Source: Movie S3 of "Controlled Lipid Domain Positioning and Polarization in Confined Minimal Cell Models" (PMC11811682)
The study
The authors confine giant unilamellar vesicles (GUVs; synthetic, cell-sized lipid bilayer vesicles, no living cells) in microfluidic channels and study how the membrane's lipid phases are distributed when the vesicle's shape is constrained.

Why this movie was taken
It is an example of one GUV in a straight, square-section channel (designed height and width 40 µm). The membrane is DPPC/DOPC/cholesterol (40/35/25 mol %), a mixture that can separate into liquid-ordered (Lo) and liquid-disordered (Ld) phases; this GUV is Ld-rich. It was loaded while heated above the mixing temperature, the flow was stopped, and the device was left to cool to room temperature. The vesicle's middle part touches the channel walls; its two ends are free and curved. Red is Rhodamine-DHPE, which marks Ld. Blue (cyan-looking in the frames) shows Lo, visualised with NBD-PE, a dye present in both phases. Single merged fluorescence panel; one image every 20 s for 1 h; clock printed as h:min:s. Scale bar 50 µm.

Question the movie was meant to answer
How does the distribution of the two lipid phases over the confined vesicle change with time during and after cooling, if at all?

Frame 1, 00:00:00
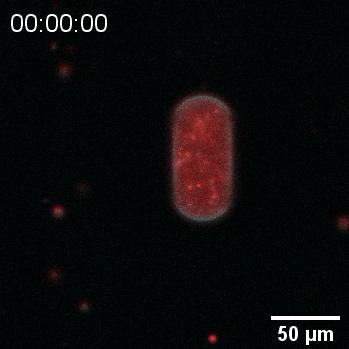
This is a single closed lipid bilayer with no proteins or cytoskeleton, so any pattern must come from lipid chemistry, membrane mechanics and contact with the channel. When warm, DPPC, DOPC and cholesterol mix. On cooling below the mixing temperature, DPPC and cholesterol pack into an ordered, stiffer Lo phase, and the DOPC-rich remainder stays softer and disordered (Ld). In free vesicles, line tension at Lo/Ld boundaries makes domains merge on meeting, usually with no preferred location. Here the channel imposes a shape, with flattened membrane against the walls and curved, free end caps. Because bending costs more in Lo, curvature could bias where each phase settles; wall contact could also slow or pin domains. The movie tests whether such a bias appears.

At the start, the vesicle is a capsule about 90 µm long that spans the channel, and its membrane looks mixed or nearly so. Rhodamine-DHPE covers both middle and caps, with no resolved dye-poor Lo patches, and NBD-PE outlines the whole rim, including both ends. Domains too small to resolve cannot be excluded. The bright Rhodamine spots are probably small vesicles or lipid aggregates in or on the GUV, since Ld domains should form broader, smooth-edged areas.

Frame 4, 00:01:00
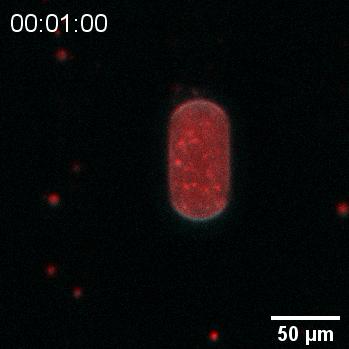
The vesicle has not visibly separated into lasting Lo and Ld areas during this first minute. Rhodamine-DHPE still covers the wall-contacting middle and both caps, with no clear, smooth-edged region that excludes it. At 40 s the rims of both caps look richer in NBD-PE, but the two dye images are focused differently: the NBD-PE outline of the vesicle is then about 4 µm longer than the Rhodamine outline, so the excess lies outside the membrane's real position and is not Lo. By 1 min the outlines nearly agree, and what remains at the near cap is a small offset between the dyes.

The bilayer is probably still near or above its mixing temperature, or holds domains too small to resolve. More small Rhodamine-bright spots are now visible in the middle, largely through refocusing. One pair keeps nearly the same place on the vesicle, which suggests it is attached or moves slowly; either lipid aggregates or small Ld-rich patches remain possible.

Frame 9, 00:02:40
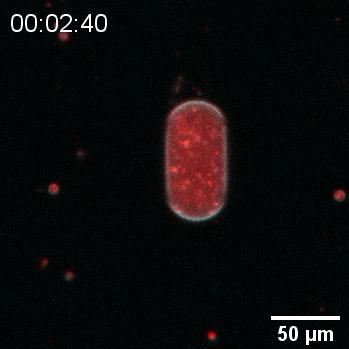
The vesicle still shows no resolved Lo domain, and its membrane gives no sign of Lo gathering at the ends. NBD-PE is prominent at both cap rims, but its strength relative to Rhodamine-DHPE there is the same as in the first image, about 0.7 at the near cap and 0.6 at the far cap, and the straight sides and the middle keep their own ratios too. A membrane that was enriching Lo at its caps should show that ratio climbing as it cools. The bright rims are better explained by membrane seen edge-on, which gathers more signal of both dyes, and by a constant difference in how the two dye images record it.

The Rhodamine-bright spots in the middle change arrangement between images. They could be mobile Ld-rich patches or attached vesicles and lipid aggregates. The capsule keeps its length, about 88 µm once in focus, and stays put while several smaller vesicles drift by roughly 7–12 µm, consistent with its snug fit in the channel.

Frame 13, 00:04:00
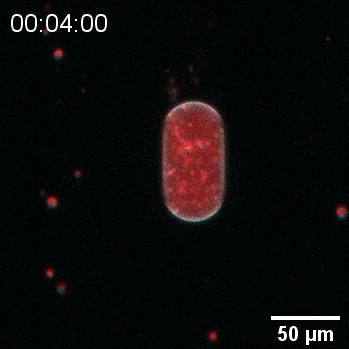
The vesicle still has no large, sharp-edged Lo domain, and the bilayer looks laterally mixed at this resolution. Both cap rims stay pale with NBD-PE, but their balance of the two dyes has barely moved since the start, and the slight rise is the same few per cent on the straight sides. Cap membrane just inside the rims looks less Rhodamine-rich than the middle, as it did in the first image, so this probably reflects how the curved cap leaves the focal plane rather than loss of Ld. At 4:00 the small neighbouring vesicles show the dyes displaced from each other along the channel, which further colours the two cap edges.

In the wall-contacting middle, the Rhodamine-bright patches rearrange between images, and some look broader or elongated by 3:40–4:00. Their irregular, partly thread-like outlines fit vesicles or lipid tangles lying in or on the GUV better than round Ld domains, although mobile Ld-rich patches are not excluded. One bright patch near a side wall recurs in much the same place. The capsule's shape is unchanged.

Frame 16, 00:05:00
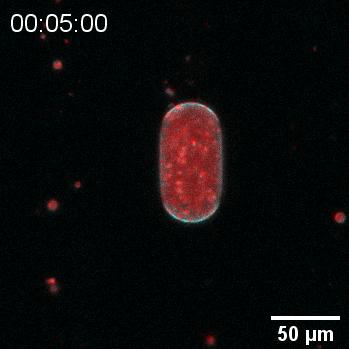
The vesicle has begun to separate: the first Lo domains appear at its near cap and shoulders while the wall-contacting middle still looks mixed. At 4:40 the near cap's rim breaks into short Rhodamine-rich segments, and by 5:00 small Rhodamine-DHPE-poor patches lie just inside that rim and at the far cap's shoulder, with NBD-PE-rich arcs between Ld stretches along the edge. At 5:00 the dye images are well aligned, since the small neighbouring vesicles no longer look split, so the pattern is not an offset. The middle shows no such holes yet. Separation may truly start at the curved ends, or the domains there may simply be seen first because they are larger or better placed in focus.

In the middle, the broad Rhodamine-bright patches of 4:00 have given way to smaller, more separate spots in new positions. One spot stays near the far cap's shoulder for the whole minute, so it may be an attached vesicle or aggregate. Neighbouring vesicles keep drifting along the channel while the snug capsule barely moves and keeps its shape.

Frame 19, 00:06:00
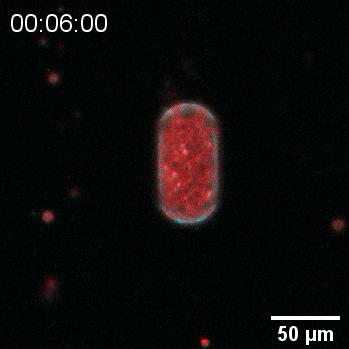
The vesicle has now phase-separated throughout: small, roundish Lo domains lie in a continuous Ld membrane, as expected for an Ld-rich mixture cooled below its mixing temperature. The largest domain, a Rhodamine-DHPE-poor patch about 7 µm across, sits at the pole of the far cap by 5:20 and persists through 6:00. Within the next image, at 5:40, domains of about 2.5–5 µm dot the wall-contacting middle as well, and by 6:00 some three dozen can be counted, with larger ones at the shoulders of both caps. NBD-PE-rich arcs on the near cap's rim are Lo domains seen edge-on.

Lo therefore forms in both flat and curved membrane, but the domains are bigger at the ends from the outset, perhaps because separation began there earlier or because they merge there sooner. Focus shifted slightly during this interval, so some of the sudden appearance in the middle may be domains coming into view. With Ld forming the continuous background, the Rhodamine-bright spots are more likely attached vesicles or aggregates than Ld patches.

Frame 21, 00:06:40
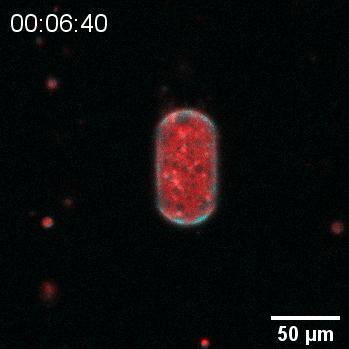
The vesicle's Lo domains are coarsening, and the largest still sit at its ends. The Rhodamine-DHPE-poor domain at the far cap's pole, about 7–8 µm wide at 6:00, reaches roughly 10 µm by 6:20 and stays broad, and dark patches at the near cap's shoulders grow too. Over these 40 s the resolved domains drop from about 37 to 29 while typical sizes in the middle rise to 3–6 µm. Fewer, larger domains mean that they are merging, as line tension would drive, though further lipid transfer into Lo on cooling may add to it. Two NBD-PE-rich arcs on the near cap keep their places with Ld between them.

The vesicle also shortens abruptly: between 6:00 and 6:20 the far cap pulls in and the capsule goes from about 88 to 84 µm, in both dyes alike and with no change in width, while the near cap hardly moves. A step within one 20 s interval suggests a single event, such as a brief leak through a pore or loss of a bud, rather than slow water loss; the images do not show which.

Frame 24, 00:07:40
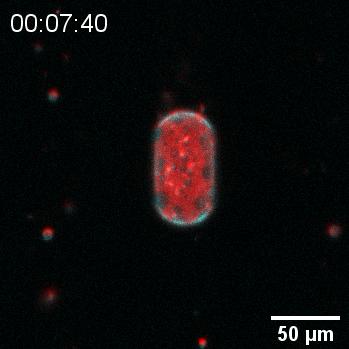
The vesicle's Lo domains are coarsening by fusion, and the larger ones now sit around its margins while the flat middle keeps mostly small ones. At one shoulder of the near cap, neighbouring Rhodamine-DHPE-poor domains at 7:20 are replaced at 7:40 by one patch about 11 µm across, as line tension should make them do on contact; the opposite shoulder carries a domain of similar size from about 7:00. The far cap keeps its polar domain and a shoulder domain, and others of about 6–9 µm lie beside the walls at mid-length, so large domains are not exclusive to the caps. Across the visible face the number falls from about 29 to 23.

They may settle where the membrane turns away from flat wall contact; chance encounters could also place them there. At 7:40 the dye images are offset, so the far cap's Ld-looking outer edge is not evidence of lost Lo.

A thin Rhodamine-rich filament now projects from the far cap's shoulder. It is probably an Ld tubule, perhaps taking up membrane freed when the capsule shortened, now to about 83 µm.

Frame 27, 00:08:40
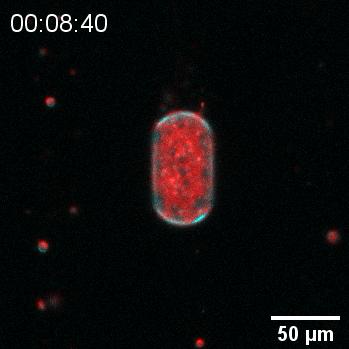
The vesicle's larger Lo domains now look settled at its margins, with little measurable coarsening over this minute. The Rhodamine-DHPE-poor patches at the two shoulders on one side persist in every image at much the same size, the near-cap one still roughly 8–12 µm long, and the near cap's other shoulder keeps its own domain. On the near cap, the NBD-PE-rich arc on that side keeps its place and by 8:40 is a bright segment about 10 µm long. It survives at 8:20, when the dye offset reverses, so it is very probably a real Lo domain seen edge-on; its late brightening could be focus.

The wall-contacting middle still carries many small Lo domains that rearrange, so its bilayer probably remains fluid. The larger patch at mid-length beside the wall fades in contrast by 8:40 but keeps its place about 37 µm from the near pole. Long-lived marginal domains fit a preference for the junction between wall contact and cap, but slow diffusion or pinning could also hold them there. The Ld filament stays anchored at the far cap. Capsule length is unchanged.

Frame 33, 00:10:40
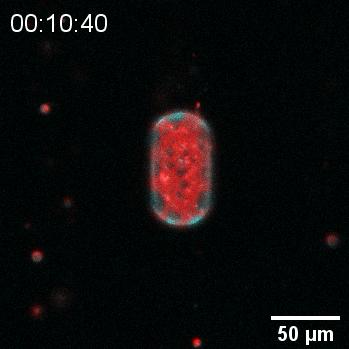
The vesicle's ends are becoming a more complete ring of separate Lo domains, while the wall-contacting middle remains mostly Ld with smaller Lo spots. At the far cap's pole, a Rhodamine-DHPE-poor, NBD-PE-rich domain emerges clearly from about 9:20–9:40 and is roughly 11 µm wide by 10:40. On the near cap, two adjacent domains beside the pole at 8:40 are a single oval of about the same total area by 9:00, so they have fused; by 10:00–10:40 this domain reaches the rim as an NBD-PE-rich arc. The opposite arc persists, with Ld between them. The near cap now carries distinct Lo patches at both shoulders, each roughly 10–14 µm long.

The middle holds fewer Lo spots, of about 3–7 µm, which still shift and merge. Both regions therefore coarsen, but the ends stay ahead. This strengthens the case for Lo favouring the ends, against the simple expectation that stiffer Lo avoids curvature. Perhaps wall contact hinders merging, or favours Ld; no domain has yet travelled from middle to cap. Capsule shape is unchanged.

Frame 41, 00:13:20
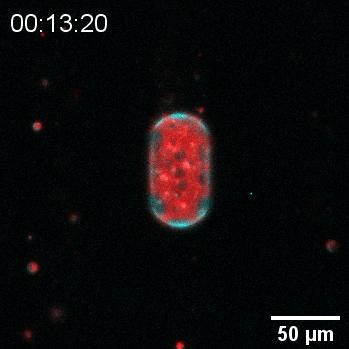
The vesicle's near cap has probably undergone a domain merger: the two Lo arcs, separated by Ld at 11:00, give way at 11:20 to one NBD-PE-rich band across the pole, which persists and is about 17–20 µm long at 13:20. Fusion fits the combined length of the arcs and would shorten the costly Lo/Ld boundary, but contact was not caught, and one arc turning out of the focal plane remains possible. The far cap's polar Lo domain also broadens to about 15 µm.

Lo now also moves out of the wall-contacting middle. A Lo spot about 6 µm across, lying off the midline nearer the far end, drifts sideways from about 12:00, touches the far cap's shoulder domain at 12:40 and by 13:00 has been absorbed into it. Other middle spots merge with each other into domains of about 7 µm. Transfer from flat wall to the vesicle's margin thus happens, by whole domains drifting and fusing, and supports Lo collecting toward the free ends. The capsule's length is unchanged, so the lipids are reorganising within a steady shape.

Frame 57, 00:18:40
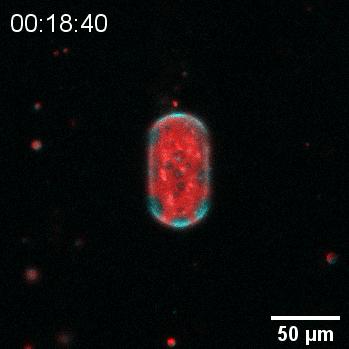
The vesicle has reached a slow stage in which its near-cap Lo domains hold their places. That cap keeps one polar and two shoulder domains for more than five minutes, each roughly 14–17 µm long at 18:40, with Rhodamine-DHPE-rich Ld between them. The far cap keeps one shoulder domain, but at 14:40 the gap between its polar domain and the Lo on the other shoulder closes to a weak seam, and they then form one NBD-PE-rich band, probably by fusion.

Line tension still favours fusion, so something probably holds the near-cap domains apart: pinning where the membrane leaves the walls, or repulsion between slightly bulged domains, as reported in free vesicles.

In the wall-contacting middle, Lo spots no longer roam. Three of about 7–8 µm and one of about 5 µm stay near the midline within roughly 2 µm of their places from 13:20 to 18:40, and smaller ones persist around them. Free domains of this size should wander several micrometres farther, so wall contact or mutual repulsion probably confines them. The contrast between large end domains and trapped middle domains persists.

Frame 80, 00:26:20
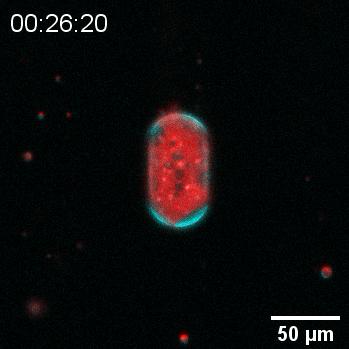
The vesicle's near-cap Lo domains have resumed coarsening. Between 19:00 and 19:20 one shoulder domain slides along the rim until it abuts the polar domain; a thin seam lasts about a minute, and by 20:20 they form a single NBD-PE-rich band, roughly 30 µm long. That nearly equals the two together, so they fused, shortening the Lo/Ld boundary. The opposite shoulder domain stays compact until 26:00, then within one image spreads along the rim, leaving a narrow Rhodamine-DHPE-rich wedge of Ld at the pole; it probably joined Lo already there. These two large domains have not clearly joined.

On the far cap, the band's polar end withdraws toward one shoulder by 21:00 and stays there, while the other shoulder domain remains separate.

In the wall-contacting middle, the same Lo spots of about 4–8 µm hold their places along the midline. Domains beside the two side walls behave differently: the one opposite the sliding shoulder creeps from about 40 to 33 µm from the near pole. These may lie in the channel corners, where membrane is less pressed to a wall.

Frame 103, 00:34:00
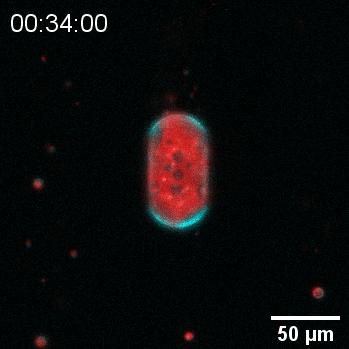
The vesicle keeps long Lo bands on both caps and small Lo domains in an Ld-rich middle, with slow changes between them. On the near cap, the large NBD-PE-rich band and the opposite Lo arc keep their places, and a Rhodamine-DHPE-tinged wedge of Ld still parts them, so they may be touching without having fused. On the far cap, Lo holds both shoulders and Ld the pole. The dyes are better aligned at 34:00, so this arrangement is not an offset effect.

In the middle, one fusion is caught: the two midline Lo spots nearest the near cap, about 7 and 5 µm across, touch at 29:20 and are one domain of about 8.5 µm at 29:40, as expected if their areas add. Otherwise four Lo spots of about 5–9 µm stay within roughly 2–3 µm of their places. Free domains this size would typically diffuse about 10 µm in this time, so wall contact or mutual repulsion probably confines them.

The Lo domains beside the two side walls are not so confined; both now lie about 28–30 µm from the near pole, several micrometres closer than at 20:00.

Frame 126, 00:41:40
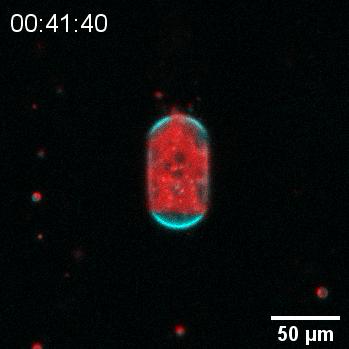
The vesicle completes its near-cap merger: the two Lo domains fuse into one Lo cap. At 34:20 the wedge of Ld at the pole has gone, leaving a continuous NBD-PE-rich rim and a boundary still bowed toward the pole; by 34:40 it runs almost straight across where the membrane leaves the walls, and it holds until 41:40. After some eight minutes with only a wedge between them, fusion and straightening take no more than about 40 s, which fits line tension acting on a fluid membrane.

Line tension may also explain the location: a large domain needs less boundary on a dome than on a flat wall. That saving is tiny for small spots, and might outweigh Lo's bending cost.

On the far cap, one shoulder domain lengthens abruptly along the rim, also at 34:20, and the Ld between the two arcs narrows from about 22 to 17 µm, then to about 14 µm by 41:40, without fusing; sharper focus may exaggerate the step. In the middle, the midline Lo spots stay put. A Lo patch lies beside each side wall, about 27 µm from the near pole, and the one on one side becomes more extensive. Neither has reached a cap.

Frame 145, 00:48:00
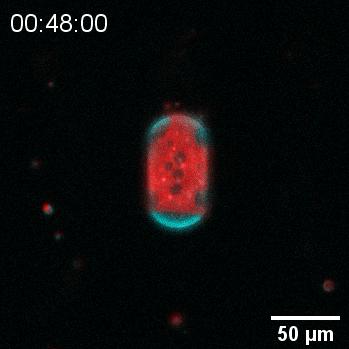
The vesicle now has one whole Lo cap, a far cap still split between Lo shoulders and an Ld pole, a few trapped Lo domains in the middle, and two wall-side domains on the move. The near cap's Lo stays in one piece, with its boundary almost straight where the membrane leaves the walls. On the far cap, Rhodamine-DHPE still fills the pole between the NBD-PE-rich shoulders, and the Ld gap has widened again from about 14 to 18 µm, so the earlier narrowing has not led to fusion. The shoulders look broader toward the middle, but the focal plane also shifts, so growth is uncertain.

Four midline Lo spots, about 5–9 µm across, keep their arrangement within roughly 2 µm and stay separate, strengthening the case for confinement. The Lo patches beside the two side walls instead drift about 6–9 µm toward the near cap, to within roughly 17–20 µm of its pole, with a strip of Ld still separating each from the cap's Lo. Arrest of the midline domains is therefore probably local to the flat wall contact: domains at the vesicle's edges remain free to travel.

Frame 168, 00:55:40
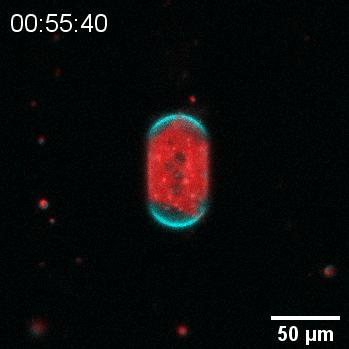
The vesicle is moving Lo from its side walls into its caps. At the far cap, a deep shoulder patch that had been distinct until 50:20 merges at 50:40 with the Lo arc on that side, leaving one smooth band that reaches nearly to the pole. At the near cap, the Lo patch creeping down one side wall is still separate at 51:20 and gone at 51:40, when the cap's Lo extends about 3 µm farther up that shoulder and its boundary tilts. Disappearance and gain coincide, so the patch very probably fused with the cap. On the opposite side, the second wall patch has come down to the cap's shoulder but is still held off by a thin strip of Ld.

By 55:40 the far cap is close to becoming one Lo cap: the NBD-PE-rich arcs almost meet, and only a few micrometres of Rhodamine-DHPE-tinged rim remain at the tip of a pointed Ld wedge. The rim is also sharper then, so focus may exaggerate the last step, and fusion there is not established.

The four midline Lo spots keep their places, so confinement there continues.

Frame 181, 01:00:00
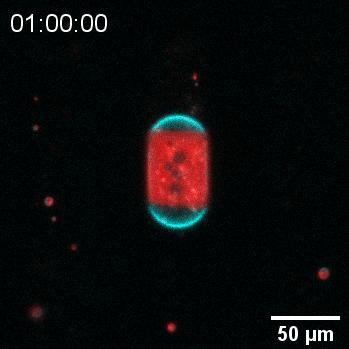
The vesicle has completed its second cap: the far cap's two Lo domains have fused, so Lo now covers both free ends and Ld forms the wall-contacting middle. The Rhodamine-DHPE-rich wedge that still reached the pole at 55:40 is gone at 56:00, when the boundary is still bowed and oblique; by 56:20 it is almost straight where the membrane leaves the walls, and it holds to the end. As on the near cap, approach took many minutes but straightening took under 40 s, so bringing domains into contact is the slow step; line tension then probably pulls the boundary short quickly.

On the near cap, a spike of Ld at one shoulder still parts the second wall-side Lo patch from the cap at 58:00. At 58:20 spike and patch are both gone, the cap's Lo reaches several micrometres farther up that side, and the tilted boundary then levels. The patch has very probably fused with the cap, making it the second wall-side domain to do so.

The four midline Lo spots keep their places, so separation is incomplete and the middle remains kinetically trapped. Capsule length is about 82 µm. Over the hour, Lo has gathered at the free caps both by mergers there and by domains arriving along the side walls.

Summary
The vesicle is a bare lipid bilayer whose pattern comes from lipid packing, line tension at Lo/Ld boundaries and the shape imposed by the channel. Until about 4:20 its membrane looked mixed, with an unchanging balance of Rhodamine-DHPE and NBD-PE at caps, sides and middle. Small Lo domains in a continuous Ld membrane appeared at the near cap and shoulders by 4:40–5:00 and throughout by 5:40.

Lo domains then merged everywhere, but those at the ends stayed larger (10:40). Cap domains fused stepwise: on the near cap probably at 11:20, again by 20:20, and into one Lo cap at 34:20; on the far cap, completion came at 56:00. Whole domains also reached the ends from the walls, at 13:00, 51:40 and 58:20. At 1:00:00, Lo covers both ends and Ld the middle, apart from Lo spots held along the midline since about 13:20. Line tension probably drives fusion and straightens the boundaries, while slow encounters set the pace. Lo's nature alone does not decide its place: in the study's Lo-rich vesicles in the same kind of channel, Ld ends up on the caps. The minority phase takes the ends, as a shorter boundary would favour; that explanation is likely but not proven.

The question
The distribution does change: a nearly uniform membrane (0:00) becomes scattered Lo domains (5:40), then larger domains at the ends (10:40), partly joined cap bands (34:00), and finally two Lo caps around an Ld middle (1:00:00). The movie answers this clearly for this vesicle. Both dyes agree at both ends, so an offset between their images cannot explain the result.

It also shows much of how Lo gets there: fusion of domains already on the caps, plus drift of wall-side domains into them. Two domains beside the side walls moved roughly 20 µm toward the near cap over about half an hour and vanished just as the cap's Lo grew on their side. Contact itself was not caught, and domains on the hidden face are not resolved. Temperature is not displayed, so cooling and later coarsening cannot be separated. One Ld-rich vesicle cannot establish generality or final equilibrium.

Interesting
1. Domains along the midline and beside the walls behave differently. Three or four midline domains, 5–9 µm across, stay within a few micrometres for over 45 minutes, while wall-side ones travel to the caps. Perhaps membrane pressed flat is slowed or its bulged domains repel, whereas the channel corners leave free, curved membrane leading to the ends. I am sure of the difference, not its cause. Changing the wall coating or corner shape, and tracking domains by height, would test it.

2. Cap domains lie close for minutes, yet once they fuse the boundary straightens within one or two images. A barrier to contact may limit the rate; elasticity theory treats distorted domain edges as giving Lo domains a fusion barrier (PMC10608175). I am moderately sure, since contact was not caught. Faster imaging with boundary-fluctuation measurements of line tension would test it.

3. The capsule shortens from about 88 to 84 µm within 20 s, between 6:00 and 6:20, soon after separation and with no change in width; a thin Ld filament stands on the far cap from about 7:00. A brief pore or a lost bud would be fast enough, while steady water loss or cooling should act gradually. I am sure of the step, not its cause, and its link to the filament is a guess. Three-dimensional imaging of volume and area, with a dye trapped inside, would test it.

